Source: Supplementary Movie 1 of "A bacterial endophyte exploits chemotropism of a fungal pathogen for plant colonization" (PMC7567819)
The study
The authors work with Rahnella aquatilis strain Ra36, a flagellated rhizobacterium first isolated from chickpea roots, and the wilt fungus Fusarium oxysporum f. sp. lycopersici. They inoculate tomato roots with one or both and examine how the microbes interact with each other and with the plant.

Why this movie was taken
It belongs to the microscopy of tomato roots exposed to Ra36. It is a single-panel, greyscale bright-field time-lapse of the root xylem of a tomato seedling, taken with a 40X objective on a Zeiss Axio Imager M2. There is no fluorescent marker in this view; a separate movie shows RFP-tagged bacteria. The description does not say whether the fungus was also present, nor the time since inoculation. The file has 190 frames; the printed clock runs from 0 to 6.322 s, about 33 ms per frame, and the stated rate is 15 frames per second. Scale bar 20 µm.

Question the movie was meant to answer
Can bacteria be seen in the root xylem, and if so, where are they and what do they do over these few seconds?

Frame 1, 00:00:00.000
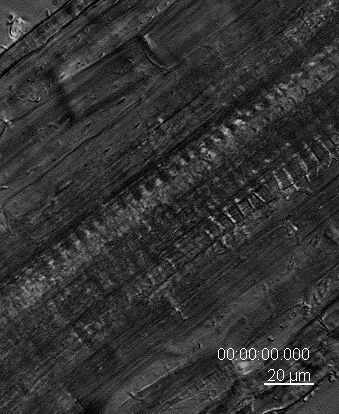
The tissue is a tomato seedling root whose water-conducting xylem runs lengthwise through the middle. Xylem vessels die at maturity, leaving hollow tubes braced by lignified wall thickenings that resist collapse under tension. Here those thickenings give the strongest contrast, as a toothed, coil-like band along the central vessel and a ladder of bars in the element beside it. Long, smooth-walled cells with occasional cross-walls flank this strand out to the root margins.

Ra36 is a flagellated rod, so it can in principle swim through liquid. The xylem sap offers such a path, and it is also the route wilt *Fusarium* uses to spread. The movie asks whether bacteria have got inside, and whether they swim, drift, jiggle or stay attached.

At time zero, small refractile bodies about 1–2 µm long, some rod-like, lie scattered singly over the elongated cells flanking the thickened vessels, and a few more sit near the root edge. Their size fits bacteria, but without a fluorescent marker they could also be plant organelles or debris. One optical plane cannot settle whether they lie inside cells, between them or on the surface. The vessel interior is too textured to reveal rods yet. Only movement can separate swimming from Brownian jitter, flow or cytoplasmic streaming.

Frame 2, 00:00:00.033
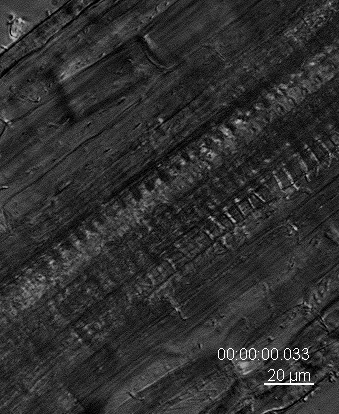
The coil-thickened vessel is already in motion inside: over this single 33 ms step the fine grain between its walls changes about three times as much as the ladder-thickened element or the flanking cells. Its toothed thickenings stay put, so loose particles, not the wall, are moving in the lumen. About half of the moving pattern is replaced in one step, whereas free diffusion of bacterium-sized particles, about 0.15 µm in this time, should leave most of it intact. That points to swimming, although rods turning or leaving focus would add to the change.

The rod-like bodies over the elongated cells keep their positions. Flagellated bacteria average about 25 µm/s in free liquid (PMC10866024), or 0.8 µm per step, so those in the flanking cells are not making fast runs in the focal plane. Attached, trapped and slowly jiggling bodies still look alike there. The grain is too dense to follow one rod, and without a marker its identity as Ra36 has to come from elsewhere.

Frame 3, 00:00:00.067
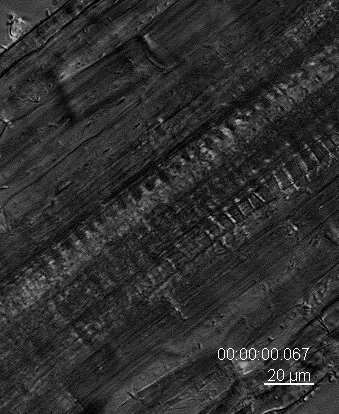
The vessel lumen keeps churning. A second 33 ms step again replaces about half of its moving grain, with a change about three times that of the surrounding tissue, while the coil's teeth and the neighbouring ladder bars hold their form. A focus shift or camera noise would alter those sharp bars as well, so the motion belongs to the vessel contents. Small cells swimming through standing sap would renew the pattern this fast; thermal jostling alone probably would not.

Over the elongated cells between the ladder-thickened element and the root margin, the separate rod-like bodies keep their spacing from one another and from the cell walls. Across 67 ms a run at about 25 µm/s would have carried a bacterium about 1.7 µm, so these are not running, whereas free Brownian motion would give only about 0.2 µm and cannot yet be excluded. Their slight outline changes are within noise. The contrast is between a busy conducting tube and largely quiet cells around it.

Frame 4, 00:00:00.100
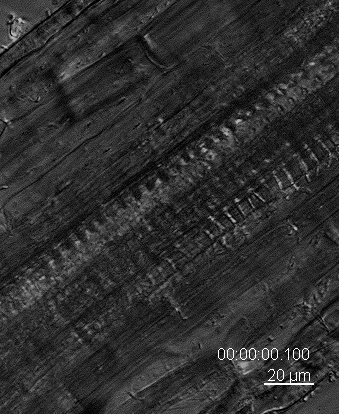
The lumen of the coil-thickened vessel continues to rearrange at 0.1 s, and the activity ends sharply at its side walls and outlines the teeth of the coil. Loose material in an open tube, held back only by the thickenings, would do this. The moving grain is bacterium-sized, and its rate of change again exceeds what diffusion should give, so motile bacteria are the likeliest contents.

The two rod-sized bodies in the elongated cell nearest the root margin keep their spacing from each other and from the cell walls. A bacterium running at about 25 µm/s would by now have covered about 2.5 µm, so neither is running; attachment, trapping or slow jiggling remain possible, as does their being plant particles. Small brightness changes in bodies near the margin are no larger than chance, so I do not read them as bobbing. The ladder-thickened element beside the busy vessel is still, so if it is also an open tube, nothing in it is visibly moving.

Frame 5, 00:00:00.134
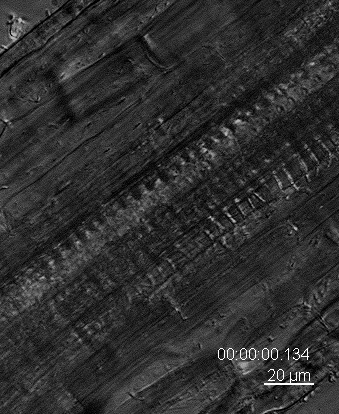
The particles in the coil-thickened vessel go on exchanging places by 0.134 s, while the coil and the ladder bars keep their shape. Each 33 ms step still replaces about half the moving grain along the visible vessel, so this is a filled, agitated lumen rather than one stray cell. I see no shared direction that would mark sap flow; swimming cells crossing in many directions would look like this.

The rod-sized pair in the elongated cell nearest the root margin stays put. The changes in outline of the body nearer the cross-wall are within the noise of the recording, so there is no good evidence that it rocks or tilts. A sustained in-plane run would by now have covered about 3 µm. The pair may be stuck bacteria or plant particles; their stillness shows only that they are not part of the motile population in the vessel.

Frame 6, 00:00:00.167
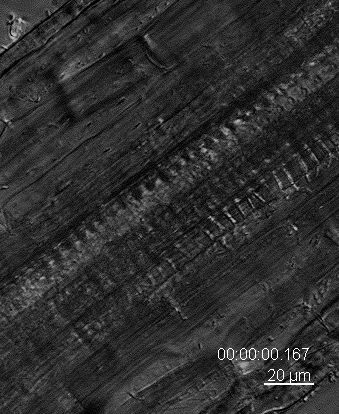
The vessel contents have largely rearranged within five steps: by 0.167 s only about a tenth of the correlation in the moving grain remains, although the wall thickenings are where they began. Free diffusion would move a bacterium-sized particle only about 0.3 µm in this time and should leave much more of the pattern intact. Active swimming is therefore the better explanation, with rods turning and passing through focus probably contributing.

The rod-sized pair near the root margin does not jiggle measurably. Its changes in outline are no larger than noise, and both centres stay fixed. A sustained run at about 25 µm/s would have covered about 4 µm. These bodies are held, or sit in contents too stiff to let them move. So the same root offers two conditions for a small particle: free movement in the hollow conducting tube and near-immobility in many places over the cells beside it.

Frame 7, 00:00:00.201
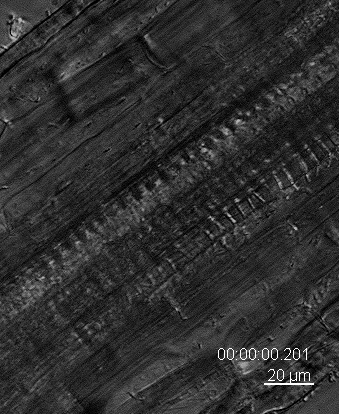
The vessel lumen remains the active compartment through 0.2 s, and its activity is steady rather than a brief burst. Every step so far has changed the grain by about the same amount, as expected if many cells already live in the sap and swim continuously. The walls stay fixed, and no drift of the whole pattern along the tube is evident, so flow is not carrying the particles past.

Outside the vessel most bodies hold position, including the pair about 6 µm apart in the elongated cell nearest the root margin. A small bright body in a flanking cell on the other side of the vessel has barely moved yet. Free diffusion would shift a bacterium-sized particle only about 0.3–0.4 µm along each axis in 0.2 s, so I cannot yet tell a tether from loose confinement in the flanking cells. In the vessel, by contrast, the pace of change already argues for propulsion.

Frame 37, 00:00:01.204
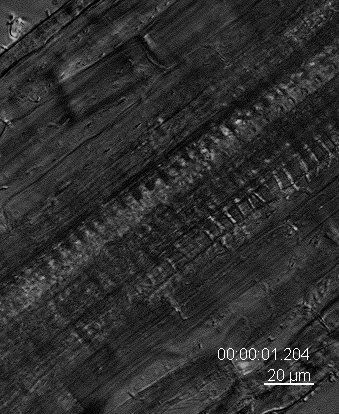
After a full second the lumen of the coil-thickened vessel holds a wholly new arrangement of particles inside an unchanged wall: the moving grain no longer resembles that at 0.2 s, while the teeth and the neighbouring ladder bars match closely. At several fixed sites, two of them about 7–10 µm long, particles churn more strongly and the pattern lasts longer. Cells crowded or caught against the thickenings would do this. Elsewhere a trace fits a particle crossing about 4 µm along the tube in 0.4 s, roughly 12 µm/s, far beyond diffusion.

The rod-sized pair near the root margin keeps its place and spacing. A free particle would typically diffuse about 0.8–1 µm along each axis in this time, so attachment or tight confinement fits. A bright body in a flanking cell across the vessel has meanwhile shifted by roughly 1 µm, so not every body outside the xylem is fixed. Its slow, local wander needs only thermal motion.

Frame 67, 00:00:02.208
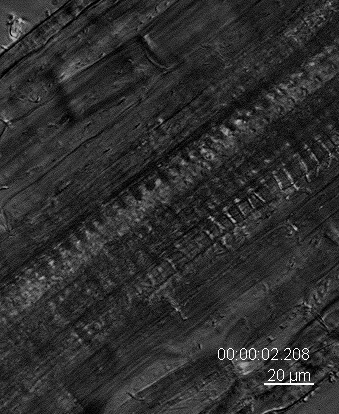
The vessel's moving population persists at 2.2 s with the same vigour, and its particles have again fully rearranged between fixed teeth. The renewal is equally fast and has no preferred direction, which fits swimmers in near-standing sap rather than a plug being drawn along the vessel. A cut or mounted root may transpire little, so still sap would not be surprising.

In the elongated cell nearest the root margin the rod-sized pair stays in place, as do most bodies beside the ladder-thickened element. A few bodies in flanking cells jiggle within a micrometre or two, and granules in a surface cell along the opposite root edge shift slowly in place. None joins a stream. In other plants, myosin-driven organelles in leaf cells average about 0.6–3 µm/s (PMC4591342), which would show as directed tracks by now. The flanking cells' moving bodies therefore look thermally agitated and confined, and could be organelles or bacteria.

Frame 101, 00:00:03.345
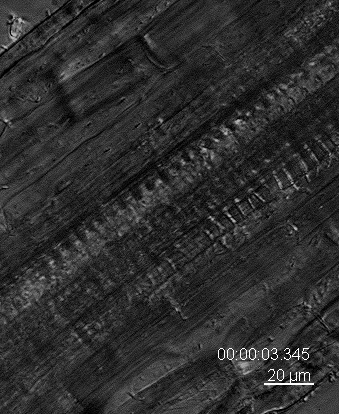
The vessel contents remain fully mobile at 3.3 s, with no sign of slowing, settling or clearing, while the wall pattern is unchanged. A trace fitting a particle that covers 4–5 µm along the tube in about 0.4 s, near 12 µm/s, again exceeds diffusion, which would give about 0.5 µm. A steady population that keeps moving without net transport is what motile bacteria in a confined liquid column would produce.

The rod-sized pair in the elongated cell nearest the root margin still keeps its position and shows no clear rotation. If these are bacteria, they are more probably stuck along their sides, or have idle or obstructed flagella, than tethered by one flagellum and spinning. Plant organelles or debris would look the same. The bright body in the flanking cell across the vessel has wandered only within about 2 µm, so it is loose but confined, and much slower to change than the grain in the lumen.

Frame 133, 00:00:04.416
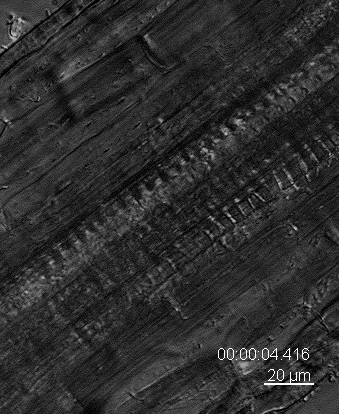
The grain inside the coil-thickened vessel is still being rearranged at 4.4 s, continuing the motion present since the first step rather than starting anew. One trace fits a particle running about 9 µm along the tube in 0.4 s, near 24 µm/s and within the usual range for flagellated bacteria, and another fits a slower run near 12 µm/s the opposite way. Runs in opposite directions within the same tube cannot both be simple drift in one current, so swimming is the best reading. Individual cells overlap too densely to follow for longer.

The rod-sized pair near the root margin keeps its position and spacing, as do most bodies nearer the ladder-thickened element, although free particles would typically have diffused about 1.6–1.9 µm along each axis. Along the margin beyond the pair, some granular material shifts slowly. That could be cell contents or loosely attached bacteria; it lacks the speed of the vessel population.

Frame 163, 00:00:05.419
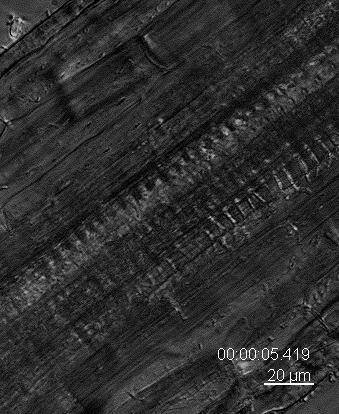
The vessel keeps its mobile contents at 5.4 s, and the coil's teeth confine them. Grain arrangements change completely from a second ago, with round grains and short oblique streaks exchanging places, and traces near 12 µm/s run both ways along the tube. The same crowded sites along the coil still churn more strongly than the stretches between them, so part of the population seems caught or gathered there while the rest passes. The sharp bars of the ladder-thickened element stay steady and exclude focus as the cause.

The rod-sized pair near the root margin and most bodies beside the ladder-thickened element keep their places, although free particles would typically have diffused about 2 µm along each axis. A few flanking bodies continue to jiggle locally. Motile, bacterium-sized particles are therefore present in the xylem lumen and not evident in the flanking cells; that they are Ra36 fits the inoculation but is not marked in this view.

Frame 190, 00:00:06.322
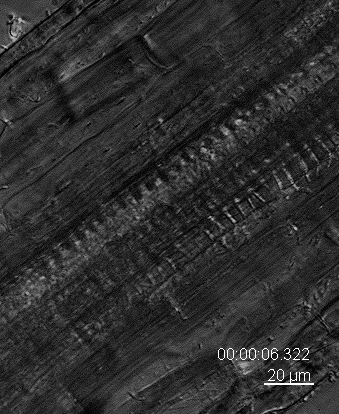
The tomato root ends the movie as it began, with a coil-thickened xylem vessel full of moving, bacterium-sized particles among mostly still cells. Over the last 0.9 s the lumen rearranges completely once more, and a trace runs along the tube near 12 µm/s, while the teeth and ladder bars keep their form. The movement occupies a band about 12 µm wide along the whole visible vessel, roughly 160 µm, and has neither slowed nor taken a net direction. Swimming explains its speed and two-way runs better than Brownian jostling or flow.

The pair near the margin and most bodies beside the ladder-thickened element stay attached or confined, although free particles would typically have diffused about 2 µm along each axis. A few jiggle within about 2 µm. The particles carry no marker here, but tagged Ra36 cells crowd and churn in the same way inside a tomato root vessel in the companion fluorescence recording, so these are very probably Ra36.

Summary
Mature tomato xylem vessels are dead, open tubes braced by lignified thickenings, which give one vessel here its coiled look and its neighbour a ladder. From the first 33 ms step the lumen of the coiled vessel is in constant motion. Its fine grain changes about three times as much per step as the surrounding tissue and loses most of its earlier arrangement within about 0.2 s, while the teeth and ladder bars stay fixed. The motion fills a band about 12 µm wide along the whole visible vessel, roughly 160 µm, and continues at the same level to 6.3 s. It has no net direction, and traces at about 12–24 µm/s run both ways. At several sites particles churn more strongly in place, as if crowded against the coil. Outside the vessel most small bodies, including a rod-sized pair near the root margin, keep their places; a few jiggle within about 2 µm, and granules along the root edges shift slowly. The earlier impressions of rocking and contrast reversal near the margin do not exceed noise.

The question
Yes: moving bacterium-sized particles are visible in the root xylem, inside the coil-thickened vessel, from the first step to 6.322 s. They swim about among the fixed thickenings, and some appear held at particular sites. Swimming is inferred: free diffusion should preserve about nine tenths of the moving pattern over 33 ms, but only about two fifths survives, and bodies jiggling in the flanking cells change far more slowly. Turning rods and passage through focus add to the change, and the crowd is too dense for long tracks of single cells. Their identity as Ra36 is not marked here, but the authors describe this as Ra36 motility, and RFP-tagged Ra36 move in a similarly dense, directionless crowd in a vessel in the companion movie. The still bodies over flanking cells may be stuck bacteria or plant particles.

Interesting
1. The coiled vessel is crowded with movers while the ladder-thickened element beside it shows none. Confidence in the contrast is high; its cause is unknown. The ladder element may be closed, immature, empty or seen only at its wall. Optical sections of tagged cells with a vessel-viability stain would tell.

2. Motion at the crowded sites along the coil lasts longer than between them. Thickenings, perforation plates or pits may trap cells, or attached cells may gather there. Confidence is moderate that the sites are real and low on cause. Fast focal stacks of sparse tagged cells, with non-flagellated and killed controls, would separate attachment, trapping and thermal motion.

3. The vessel population has no net drift, so sap was probably nearly still during imaging. In a transpiring plant, flow might carry the same cells along the tube. Confidence in the absence of drift is high; the consequence is a guess. Imaging an intact seedling with an applied flow would test whether swimming matters against it.

